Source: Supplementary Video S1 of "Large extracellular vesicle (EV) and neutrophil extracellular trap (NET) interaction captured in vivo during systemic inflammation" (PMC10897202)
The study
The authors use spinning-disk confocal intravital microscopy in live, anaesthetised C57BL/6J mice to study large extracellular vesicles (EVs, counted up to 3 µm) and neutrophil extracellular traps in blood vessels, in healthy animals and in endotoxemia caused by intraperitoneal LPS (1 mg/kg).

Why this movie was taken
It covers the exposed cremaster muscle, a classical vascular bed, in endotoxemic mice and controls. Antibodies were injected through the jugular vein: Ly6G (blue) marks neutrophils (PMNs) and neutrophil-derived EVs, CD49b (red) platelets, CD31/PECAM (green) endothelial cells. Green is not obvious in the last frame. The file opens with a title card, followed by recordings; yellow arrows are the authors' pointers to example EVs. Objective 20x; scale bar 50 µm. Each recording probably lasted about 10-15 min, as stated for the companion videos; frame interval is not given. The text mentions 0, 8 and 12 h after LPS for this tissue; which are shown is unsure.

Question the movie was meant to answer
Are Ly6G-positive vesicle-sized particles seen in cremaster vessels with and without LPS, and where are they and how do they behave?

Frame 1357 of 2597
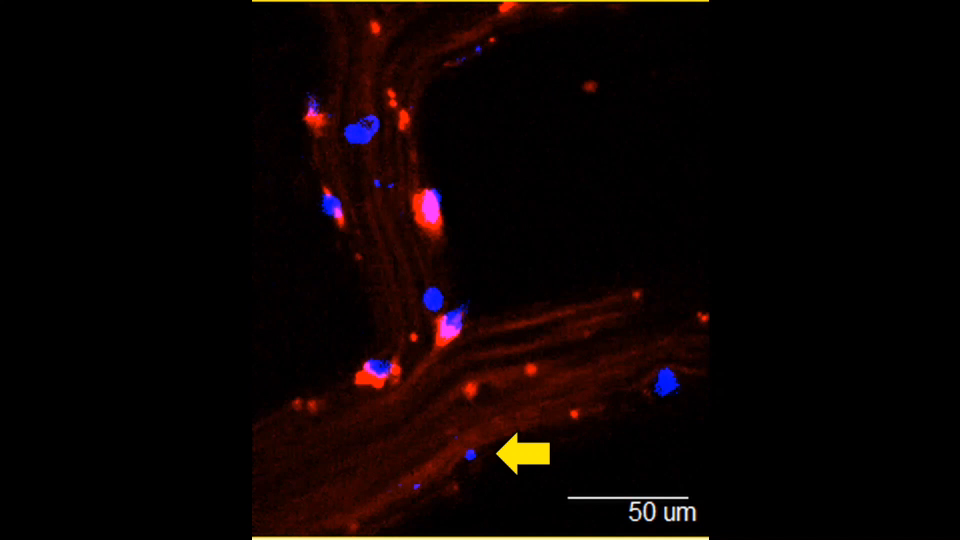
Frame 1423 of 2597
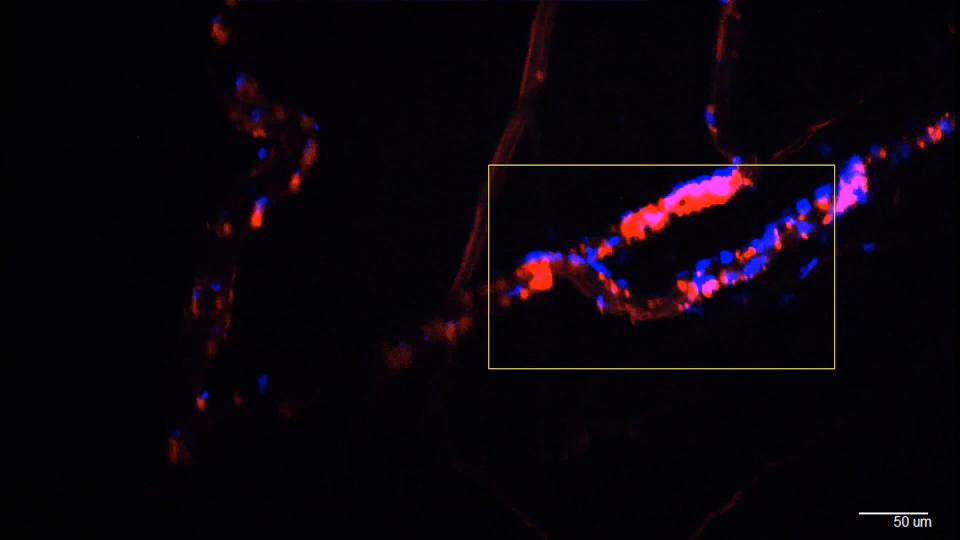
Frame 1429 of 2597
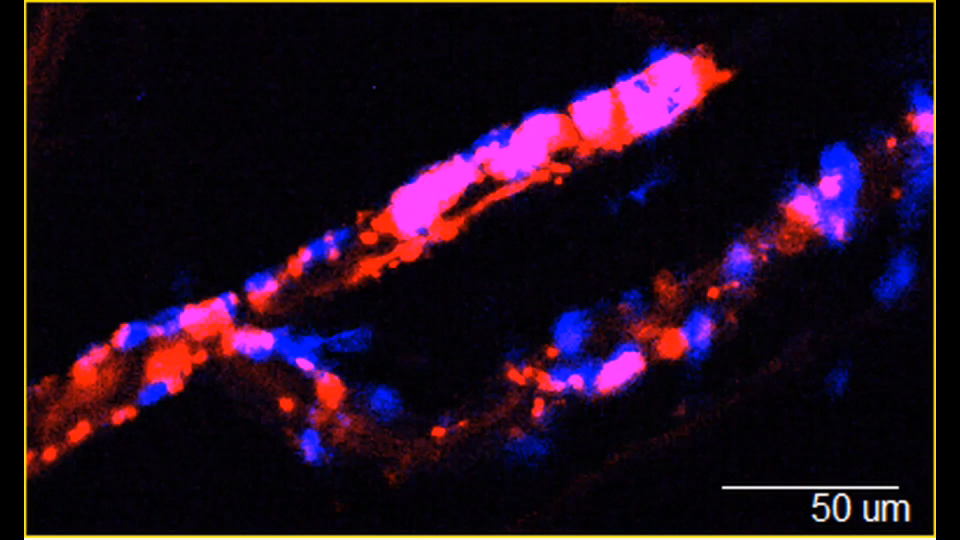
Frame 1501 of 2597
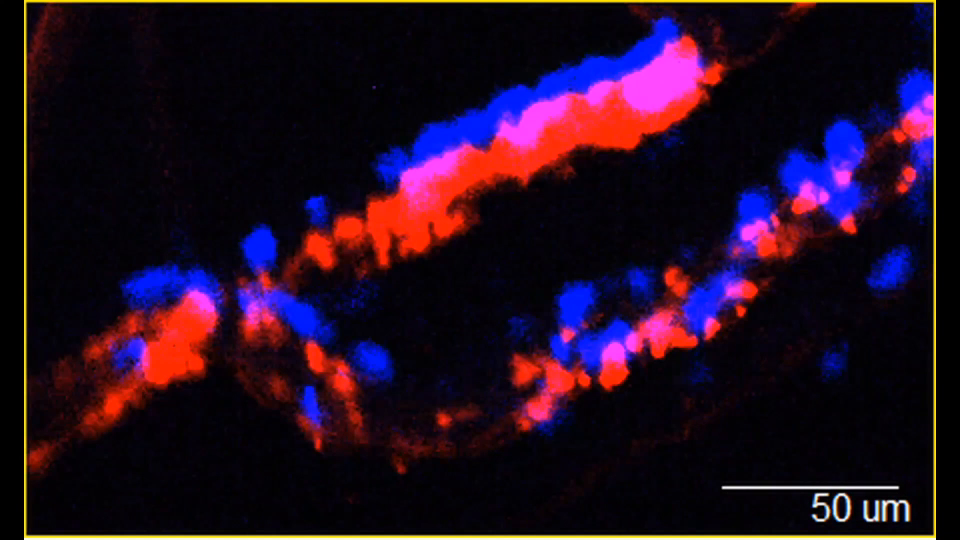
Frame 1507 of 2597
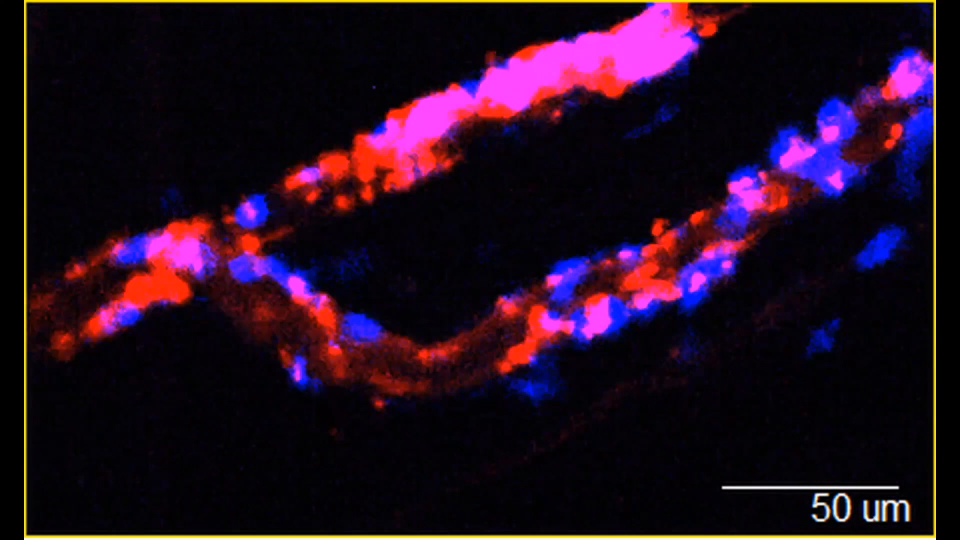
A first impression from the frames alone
A rolling neutrophil stops against one platelet-coated neutrophil and then against another. Seen: near 1334 a round, CD49b-free neutrophil lies against the lumen side of the heavily CD49b-coated wall neutrophil. By 1357 it lies against the platelet-capped neutrophil at the lower junction. The overview shows the same route continuing round the opposite corner, where another CD49b-bearing neutrophil sits. Known: platelet P-selectin can support secondary capture of leukocytes through PSGL-1. Inference: platelet-coated neutrophils may serve as stepping stones for later neutrophils, so pauses would be set by these sites and not only by endothelial selectin. Coincidence in a narrow, crowded vessel is a real alternative.

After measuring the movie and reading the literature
Rolling neutrophil slides past platelet-coated neutrophils without stopping
A rolling white blood cell that seemed in still pictures to stop against two platelet-covered white cells in fact kept moving past both, and was slowest at a vessel bend well before it reached them.

The causal idea cannot be tested on this file: there is no P-selectin or PSGL-1 block, no platelet depletion and no z-stack, and only three neutrophils take this route. What can be tested, whether the cell stops, came out against the claim.

The first reader saw a platelet-free neutrophil beside one platelet-coated neutrophil near 1334 and beside another at 1357. Both positions are real. The stops are not. Rounding the inner bend, the cell creeps at 1.7-3.4 um per step for seven steps, more than 50 um before the coated wall cell. It then runs at 13-15 um per step, makes one shorter step of 6.5 um at contact, leaves at 16.4 um, and is still moving at 10.2 um per step as it nears the second coated cell. Over its track it is faster, not slower, near coated cells. The zoom is a slowed replay with duplicate frames, one just after contact, which lengthens the apparent dwell. The overview continues further: the cell touches the lower cell at 991, is clear at 996, touches the opposite-corner cell at 1001 and is past it at 1006.

Two other neutrophils take the same route. One was lost between 1101, just upstream of the coated cell, and 1106, so its passage was not seen. The other paused at the bend, then swept past the coated cell, and was at the lower junction at 1021, when the coated neutrophil there had already gone. So 0 of 3 arrest at the first coated cell and 0 of 2 at the lower junction; 2 of 3 are slowest on the bend. The one lasting join was on a mid-lumen neutrophil with 0-42 bright platelet-channel pixels against 465-613 on the coated cell, a single event.

Against my reading: the first cell does make a short step at contact; a one-frame brake in the others would be missed; and single platelets sit near the bend, one with the second cell during its pause, so platelets may matter there. Colours are probably taken in sequence through a filter wheel, so contact itself is uncertain.

I read this as coincidence on a shared path, about 80% likely; why the bend slows cells is untested. The paper reports only numerous neutrophil-platelet interactions. Its companion movies that I opened cannot test the point. Platelet-dependent neutrophil capture in cremaster venules is already established in PMC4859536, and secondary capture by platelet P-selectin is reviewed in PMC6255980. This movie adds no new case.

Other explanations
(1) Brief platelet-assisted brake at coated neutrophils. For: A's 6.5 um contact step and 10.2 um step. Against: no arrest; A faster near coated cells overall; C shows no resolvable delay at the facing site, although a one-frame brake in C or B would be missed. About 12%, shared with (2).
(2) Steric bump or detour round a bulky cell. For: A passes on the lumen side and regains speed at once. Not separable from (1).
(3) Stepping-stone recruitment with pauses set by coated cells. Against: 0 of 3 cells arrest at the facing cell, and the one lasting join is on a platelet-poor neutrophil (one platelet at its edge in some frames). About 3%.
(4) Depth or colour lag. Single plane and excitation filter wheel, so sequential colours are likely (inference), and contact by a cell moving ~15 um/frame is uncertain. Likely contributes.
(5) Edited playback. Duplicate frame 1346, just below the facing cell, lengthens the apparent dwell in the zoom.

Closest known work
Nearest: PMC4859536 (opened, passages read). In inflamed mouse cremaster venules, adherent platelets capture neutrophils and then monocytes through CD40/CD40L, with P-selectin/PSGL-1 signalling; over 85% of adherent neutrophils colocalise with platelets. Same: tissue, cells, platelet 'hot spots', and adherent platelets and neutrophils together recruiting later leukocytes (monocytes). Differs: local CCL2/TNF, quantified with blockade. Nothing established is left as new here: one rolling cell touches and does not stop.
PMC6255980 (opened, review passages): secondary capture of free-flowing neutrophils by P-selectin on adherent platelets via PSGL-1, citing Schmidtke and Diamond 2000 (not opened). Same proposed mechanism; no test on platelet-coated neutrophils in what I read.
PMC5116072 (opened, keyword passages only; abstract): platelets bind intravascular neutrophils via P-selectin/PSGL-1 and induce neutrophil EVs. Same: platelet-coated neutrophil; no secondary capture in what I read.
PMC4928115 (not opened, abstract): tethers and microjumps of neutrophils on P-selectin in a flow chamber.

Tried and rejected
Arrest at the facing cell: rejected for A. Arrest at the lower and opposite cells: rejected by the overview continuation. Slower near coated cells: opposite sign in A. Slow phase explained by nearby platelets: no clear relation (speed against red px rho +0.40, p 0.09). Lasting joins prefer platelet-rich hosts: one event, platelet-poor host. Randomised positions not run: three cells, every fifth frame. Zoom-overview correlation r 0.69-0.87, so alignment rests on cell positions. A's 1336 position was corrected by a few px by eye for platelet glow. By-product, not pursued: the lower-junction coated neutrophil is gone between 1011 and 1016, leaving Ly6G fragments to 1046; the paper reports no real-time EV release in cremaster; loss of focus not excluded.

